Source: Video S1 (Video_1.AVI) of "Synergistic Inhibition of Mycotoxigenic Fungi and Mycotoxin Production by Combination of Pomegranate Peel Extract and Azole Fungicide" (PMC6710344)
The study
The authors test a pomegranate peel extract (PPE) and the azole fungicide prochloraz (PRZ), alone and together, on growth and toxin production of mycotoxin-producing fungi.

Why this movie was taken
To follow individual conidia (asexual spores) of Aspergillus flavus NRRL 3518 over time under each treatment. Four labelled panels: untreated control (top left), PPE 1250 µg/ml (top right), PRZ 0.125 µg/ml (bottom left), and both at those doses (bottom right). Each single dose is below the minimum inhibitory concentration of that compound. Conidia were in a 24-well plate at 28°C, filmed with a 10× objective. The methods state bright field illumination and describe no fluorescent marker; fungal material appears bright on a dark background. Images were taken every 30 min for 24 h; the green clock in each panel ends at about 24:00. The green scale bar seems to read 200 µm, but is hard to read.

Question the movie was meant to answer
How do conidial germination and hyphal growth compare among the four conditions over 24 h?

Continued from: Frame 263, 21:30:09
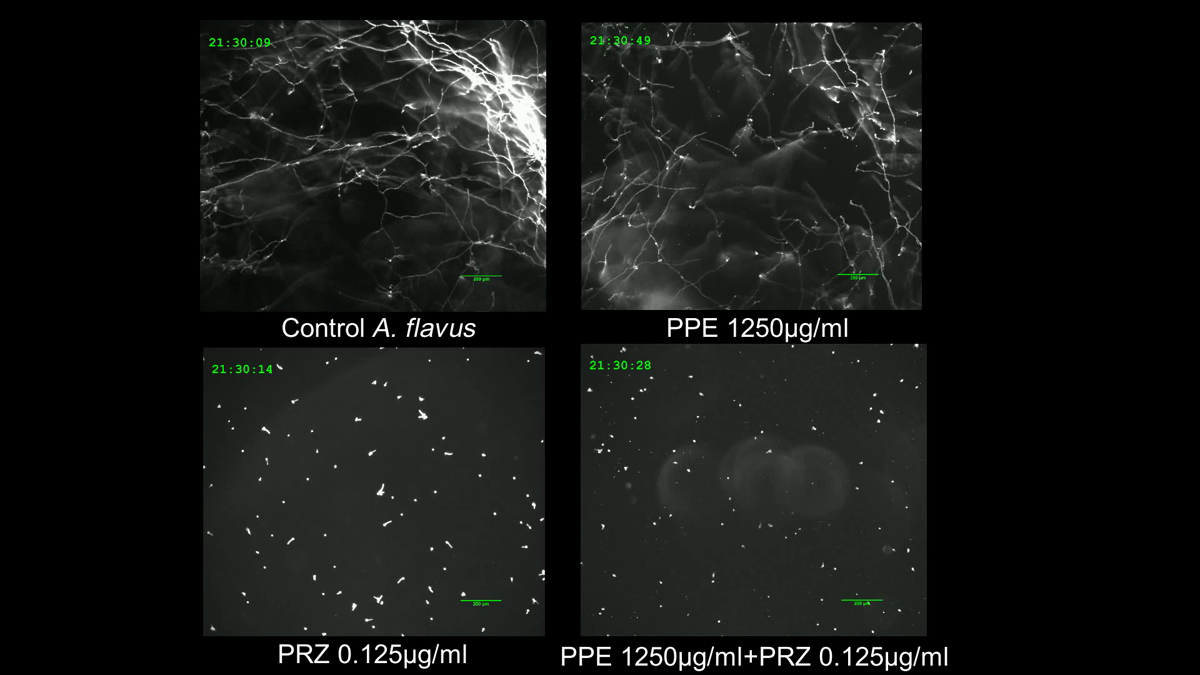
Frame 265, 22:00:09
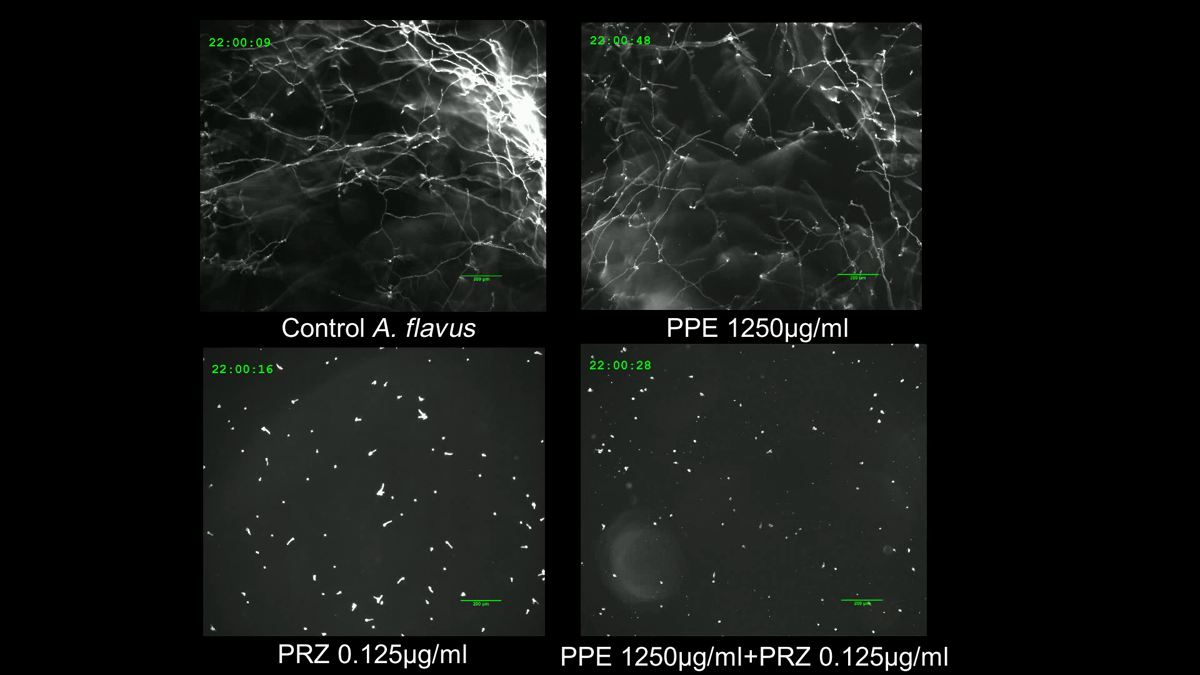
The untreated mycelium continues to fill in and to form swollen-ended side processes. Around the old germling bodies several short stalks now carry rounded, bright ends, and one beside a long central hypha has rounded up within about two hours. Ends of this kind would fit young conidiophore vesicles, where tip growth gives way to even swelling, though no spores are resolved on them. Established hyphae mostly hold their courses, as expected if new wall is added mainly at tips. Some of the added brightness around the edge clump is overlap and out-of-focus growth, so it does not measure biomass directly.

PPE-exposed hyphae are also still growing: individual in-focus tips move forward by about 10-20 µm in this half hour, and new stretches of hypha come into view across the network.

Under PRZ alone the rods keep lengthening slowly. About one spore in seven gains 4-7 µm in this half hour and none shortens comparably, so nearly half the conidia are now more than 10 µm longer than at the start. Combined-treatment conidia stay mostly compact, with little change from 21:30 beyond the limits of measurement.

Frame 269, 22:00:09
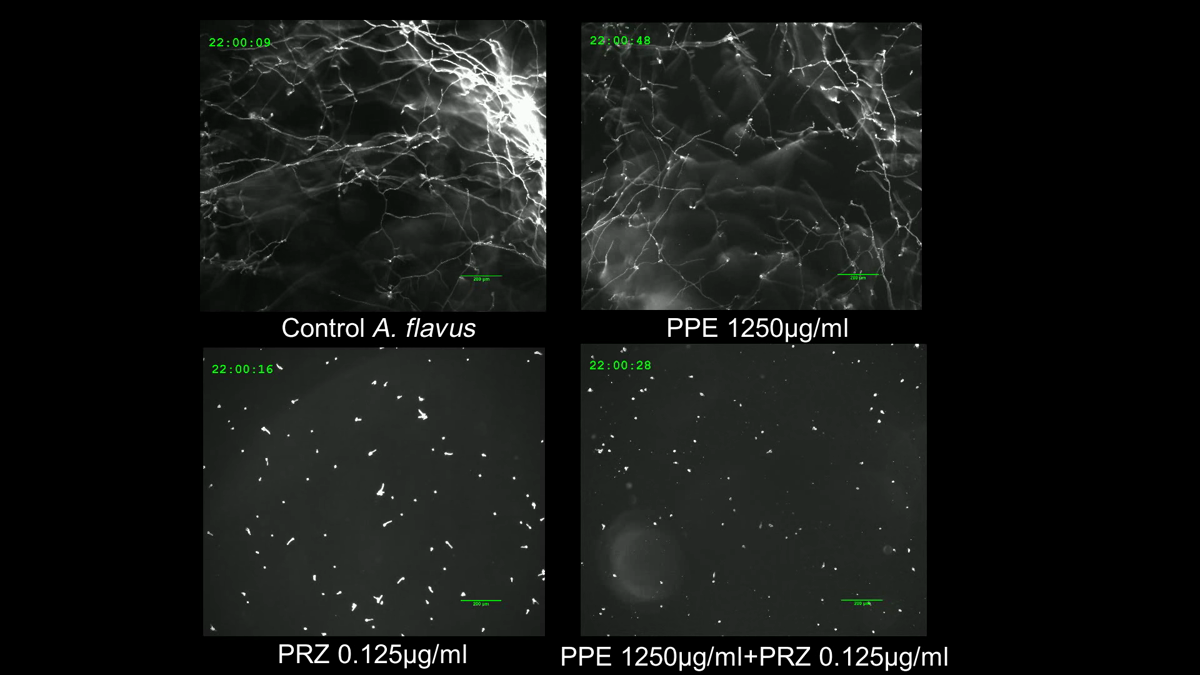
The fungus shows no new growth in any of the four wells because no biological time has passed: every panel's clock still reads 22:00, so this is the same time point held on screen. The stillness of the untreated and PPE-exposed hyphae is therefore not evidence that tip growth has paused, and the unchanged PRZ-only and combined conidia add nothing to the case for arrest. The 22:00 reading stands: a mycelium in the control and under PPE, swollen-ended side processes in the control, slowly lengthening rods from nearly half the conidia under PRZ alone, and mostly compact conidia under the combination. Only a later time point can show whether the rods keep lengthening or more combined-treatment spores escape.

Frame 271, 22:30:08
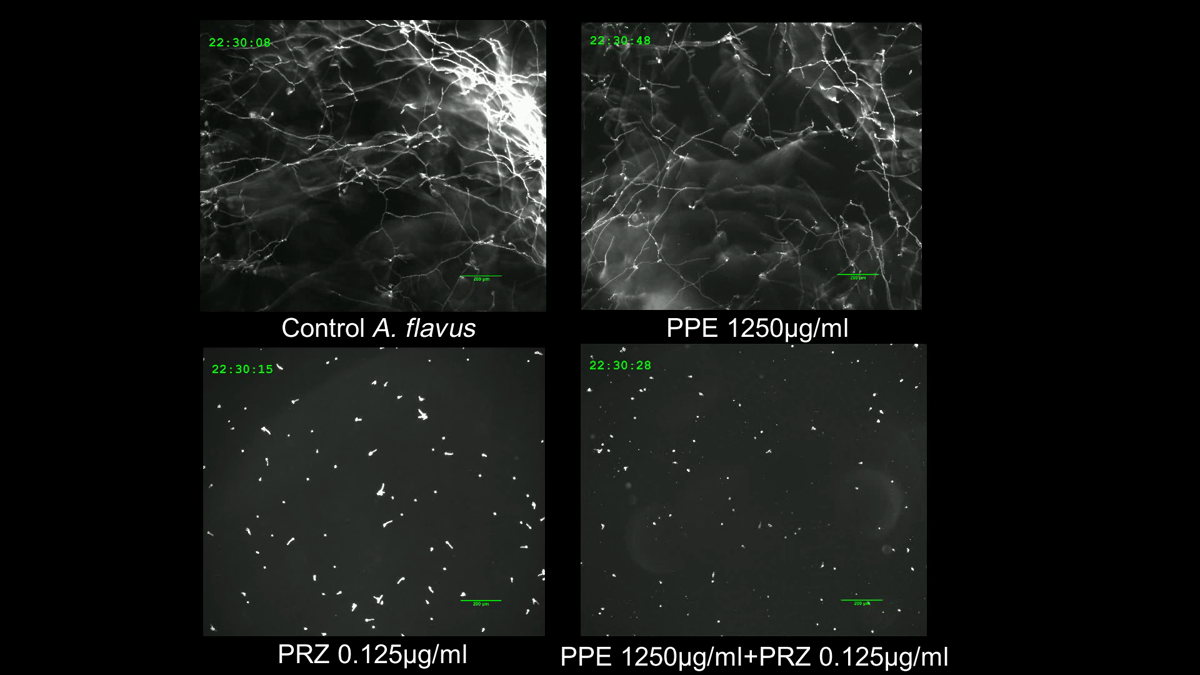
The untreated mycelium keeps adding hypha at its tips while more side processes swell at their ends. A branch entering the dense mass from its side advances by about 10 µm in this half hour, if the bar reads 200 µm, and the rounded ends on the short stalks grow brighter and broader in place. Their stalks hardly lengthen meanwhile, which suggests that wall is now being added over the whole end rather than at a point. Small focus changes could alter the look of single knobs, but not the rise across so many.

The PPE-exposed network also keeps growing: in-focus tips advance by roughly 10-20 µm and more hypha is added than is lost from view. No stalks with comparable rounded ends are evident there.

Under PRZ alone, gains over one half hour are near the limit of measurement; a few rods lengthen by 5-7 µm, so extension is very slow rather than shown to have stopped. Combined-treatment conidia keep their positions and compact, oval or pointed outlines; the shifting halo is optical. Stillness there cannot show whether they are alive.

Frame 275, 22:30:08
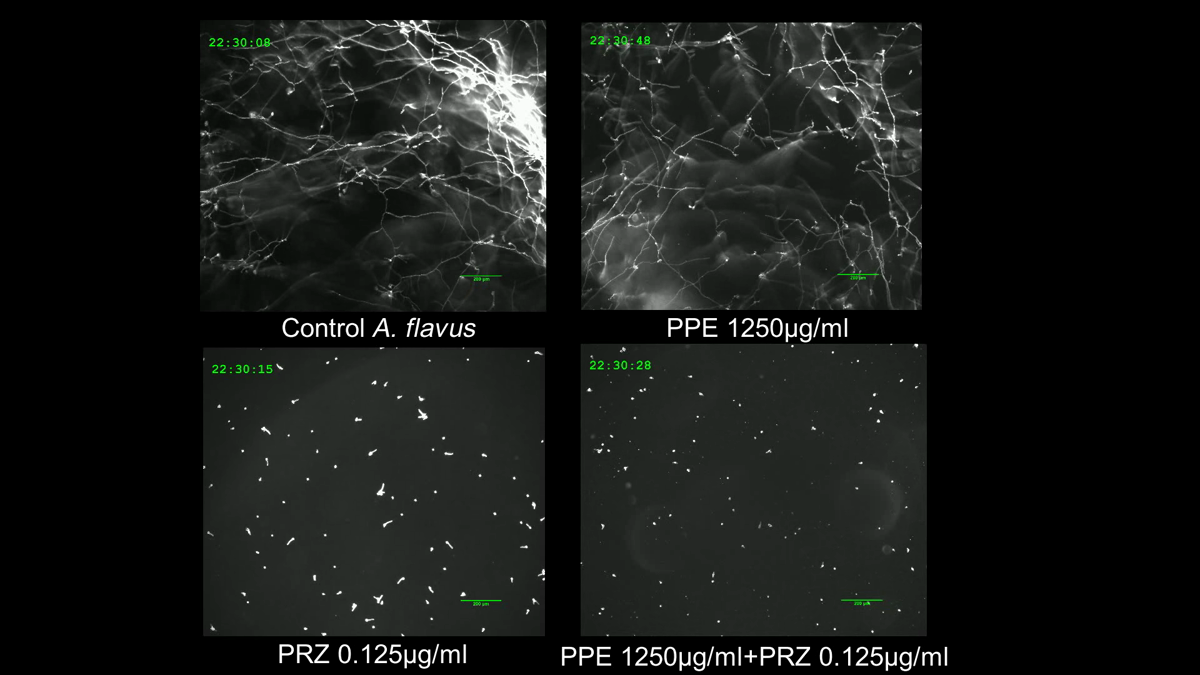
The fungus shows no growth in any well because no biological time separates these views: every panel's clock still reads 22:30, so this is the same time point held on screen. Hyphae in the control and under PPE keep the same tips and crossings, which says nothing about whether extension has slowed, and the unchanged conidia under PRZ alone and under the combination add no evidence for arrest.

The 22:30 reading therefore stands. Untreated and PPE-exposed spores have built mycelia, the control also bears stalks with swollen ends, about half the PRZ-only conidia carry short outgrowths, and most combined-treatment conidia remain compact, with over a quarter slightly elongated. The remaining time points, to about 24:00, can show whether those trends continue. They cannot show whether ungerminated spores are alive; that would need transfer to drug-free medium or a viability stain.

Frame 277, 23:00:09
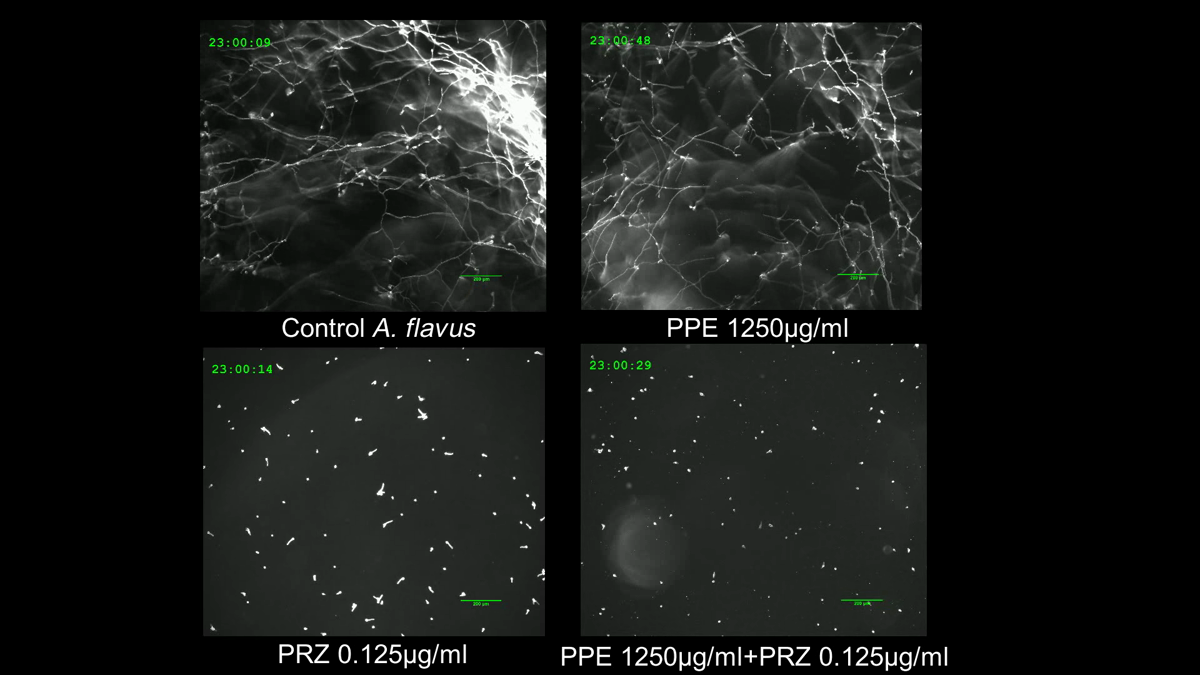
The untreated mycelium keeps filling in. A side branch away from the dense mass lengthens by roughly 30-40 µm in this half hour if the bar reads 200 µm, although sharper focus may add to that, and more short stalks now end in distinct rounded knobs about 15-20 µm wide. A long hypha near the mass shifts sideways as a whole, so brightness there is no guide to growth. Older hyphae and their crossings otherwise hold their courses, as expected if wall is added mainly at tips.

The PPE-exposed network continues to gain hypha: a tip crossing an open gap advances by about 15-20 µm, and side branches lengthen.

Under PRZ alone the rods lengthen slowly but measurably; about one spore in eight gains 4-7 µm and none loses as much. More than half the conidia are now over 10 µm longer than at the start. Too little ergosterol at the tip membrane would explain growth this slow.

Combined-treatment conidia keep their positions; under a third are elongated, mostly by 10-20 µm, and the large glow among them is optical. None has produced a hypha, so the contrast with PRZ alone still holds.

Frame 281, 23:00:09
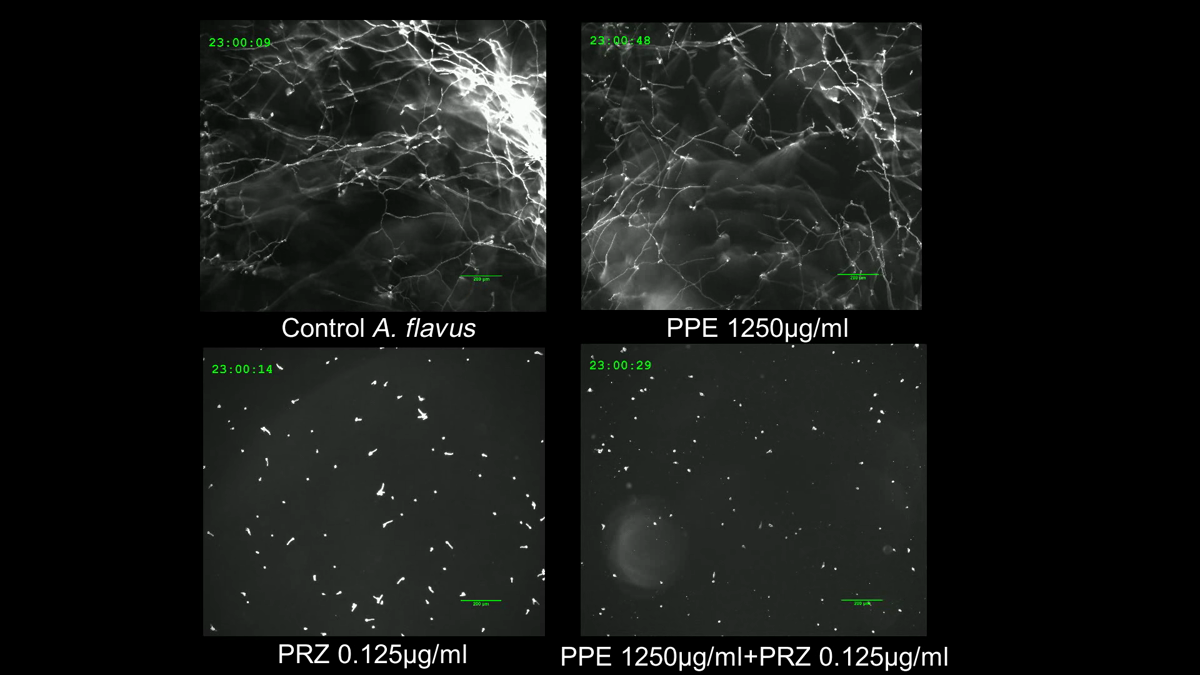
The fungus shows no growth in any well because no biological time has passed: all four panel clocks still show the 23:00 time point. The unchanged tips in the control and PPE mycelia say nothing about whether extension has slowed, and the still PRZ-only bodies are no evidence that their outgrowth has stopped.

The held view shows how far PRZ-only outgrowth has come: many bodies there are rod-like or forked, the longest roughly 60-70 µm if the bar reads 200 µm, though some of these are clumps. Prochloraz alone therefore lets a substantial share of conidia establish polarity while severely limiting extension. Most combined-treatment conidia remain compact, and those that have elongated are short, so PPE's apparent contribution is to hold spores at or just after germ tube emergence. How it does so, and whether those spores are alive, remains unknown.

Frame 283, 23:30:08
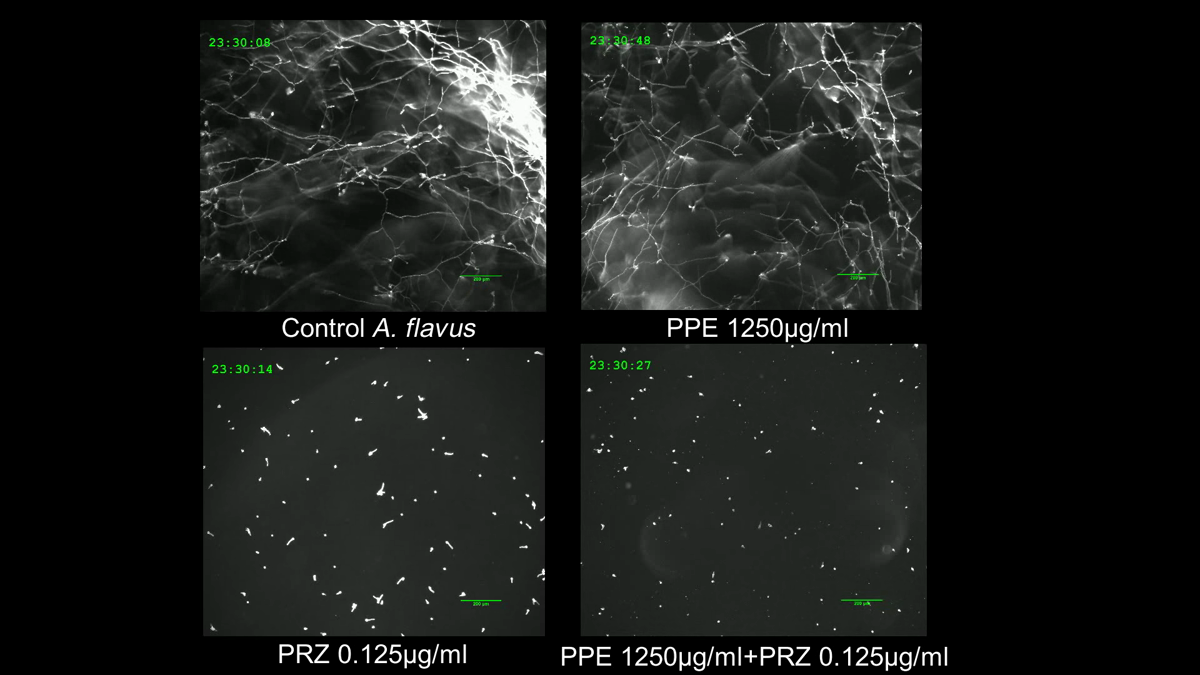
The untreated mycelium is still extending at individual tips while its older framework stays fixed. A hypha running out below the dense mass gains roughly 20-30 µm in this half hour if the bar reads 200 µm, close to the earlier pace, so secretory supply probably still reaches the tips late in the day. Rounded ends on the short stalks are now common, often several around one old germling body.

Under PPE, in-focus hyphae also extend: tips advance by about 10-20 µm, side branches lengthen, and this interval adds more sharp hypha than any since 20:00, part of it perhaps coming into focus. The hazy, fold-like background shifts too, probably material above the focal plane.

PRZ-only rods and forks lengthen slowly, about one spore in seven by 4-8 µm in this half hour and none shortening by as much, so extension after polarity is impaired rather than stopped. Combined-treatment bodies keep the same places; the moving halo is optical. About a third are oval, pointed or shortly elongated, and a few single spores among them have clearly drawn out one end since mid-movie, so the combination's block is not complete in every spore.

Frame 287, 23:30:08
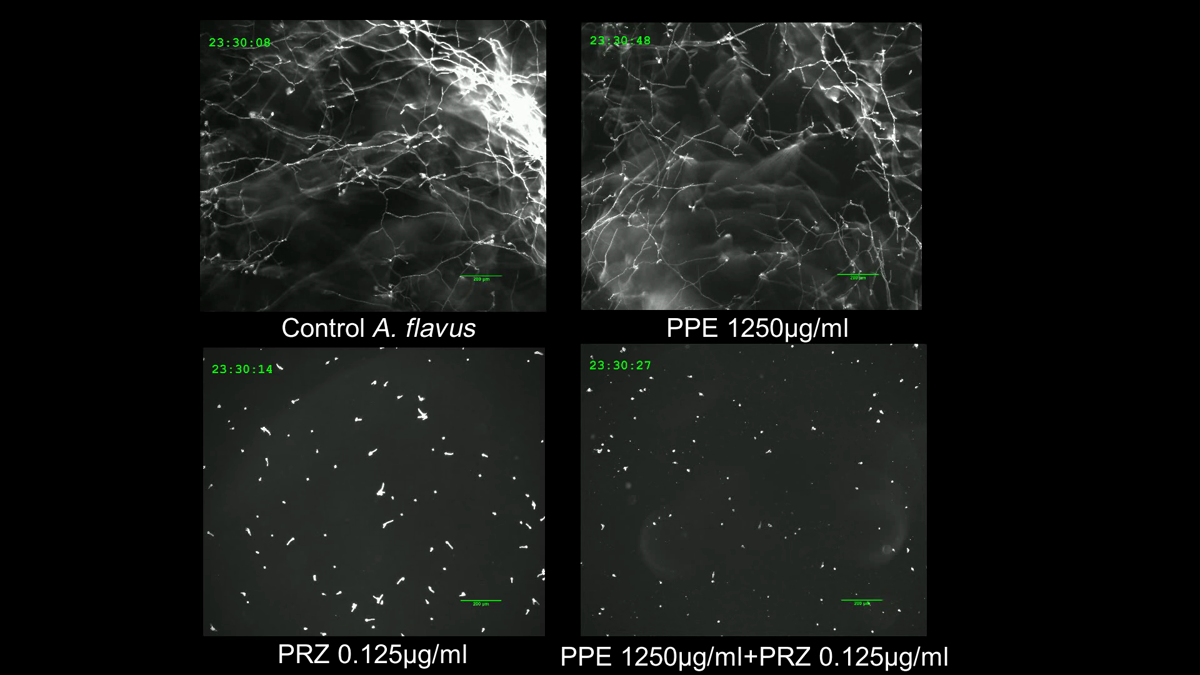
The fungus shows no growth in any well because no biological time has passed: every panel's clock still reads 23:30, so this is the same time point held on screen. The fixed tips in the control and PPE mycelia do not mean extension has stopped, and the unchanged PRZ-only and combined bodies add nothing to the case for arrest.

The held view does show many rounded, bright bodies in the control, each about 15-20 µm wide and most at the end of a short stalk. They are not the parent conidia: most lie away from any starting spore, on stalks that grew out after about 19:00 and swelled at the end afterwards. A stalk with a terminal swelling is the early form of an *Aspergillus* conidiophore, so part of this mycelium may be switching from growth to spore formation. Sporulation in liquid is unusual for a relative: submerged *A. nidulans* hardly makes conidiophores without exposure to air, and needs about 18 h of growth before it can respond (PMC4929475). Swollen vegetative tips therefore remain possible. Under PRZ alone, outgrowths remain short rods or forks, without such a network or such knobs.

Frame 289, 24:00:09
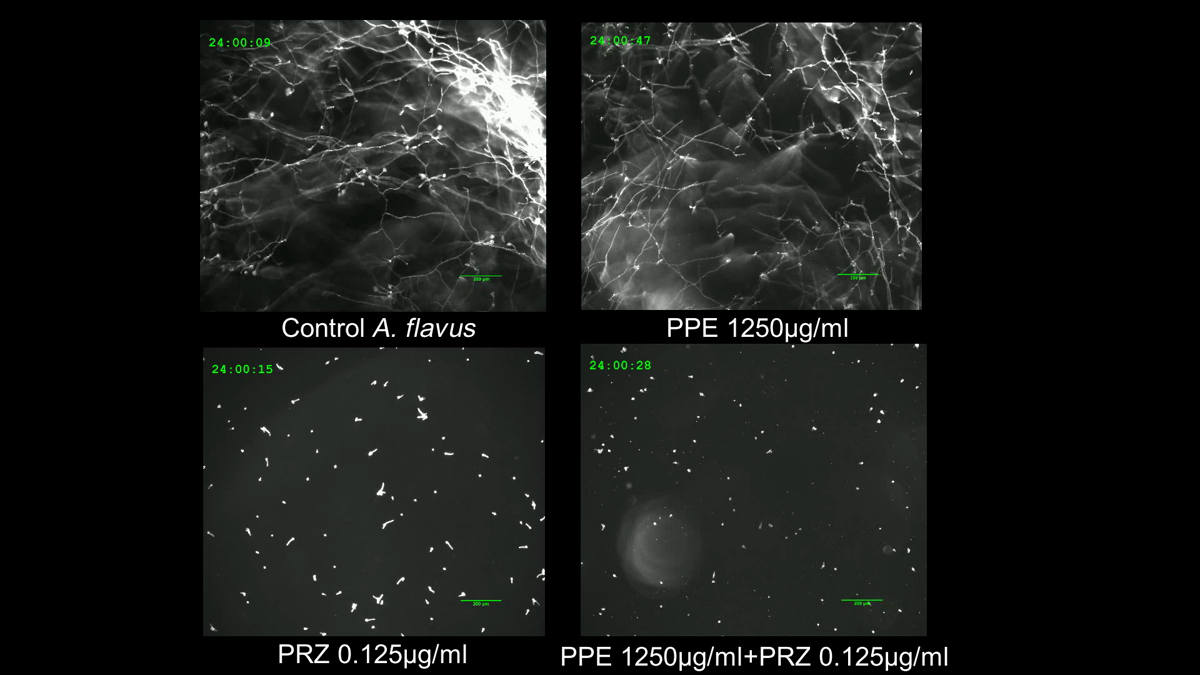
The fungus ends the day in four distinct states. In the control, some tips still advance roughly 20-30 µm in this half hour if the bar reads 200 µm, and many short stalks end in rounded knobs about 15-20 µm wide, possibly young conidiophores. The framework behind stays put, and the shifting haze is probably out-of-focus hyphae. The PPE network also keeps extending by about 15-20 µm at single tips, and no comparable knobs are evident there, so any step toward sporulation seems to lag as germination did.

PRZ-only rods and forks are still lengthening, about one spore in six by 4-6 µm. At roughly 3-5 µm per hour for the faster ones, they grow about a tenth as fast as control tips, consistent with polarity established but extension starved of ergosterol. Under the combination, single half hours show little change; the large glow is optical.

Over 24 h, PPE alone delayed germination but allowed a mycelium. PRZ alone let about 60% of conidia lengthen by more than 10 µm, late and stunted; together, about a third did so, and only one in ten gained more than 20 µm against more than one in three under PRZ alone. That fits complementary action, with PPE perhaps adding stress before or during polarization. True synergy, and whether the compact spores are dead or only arrested, remains untested here.

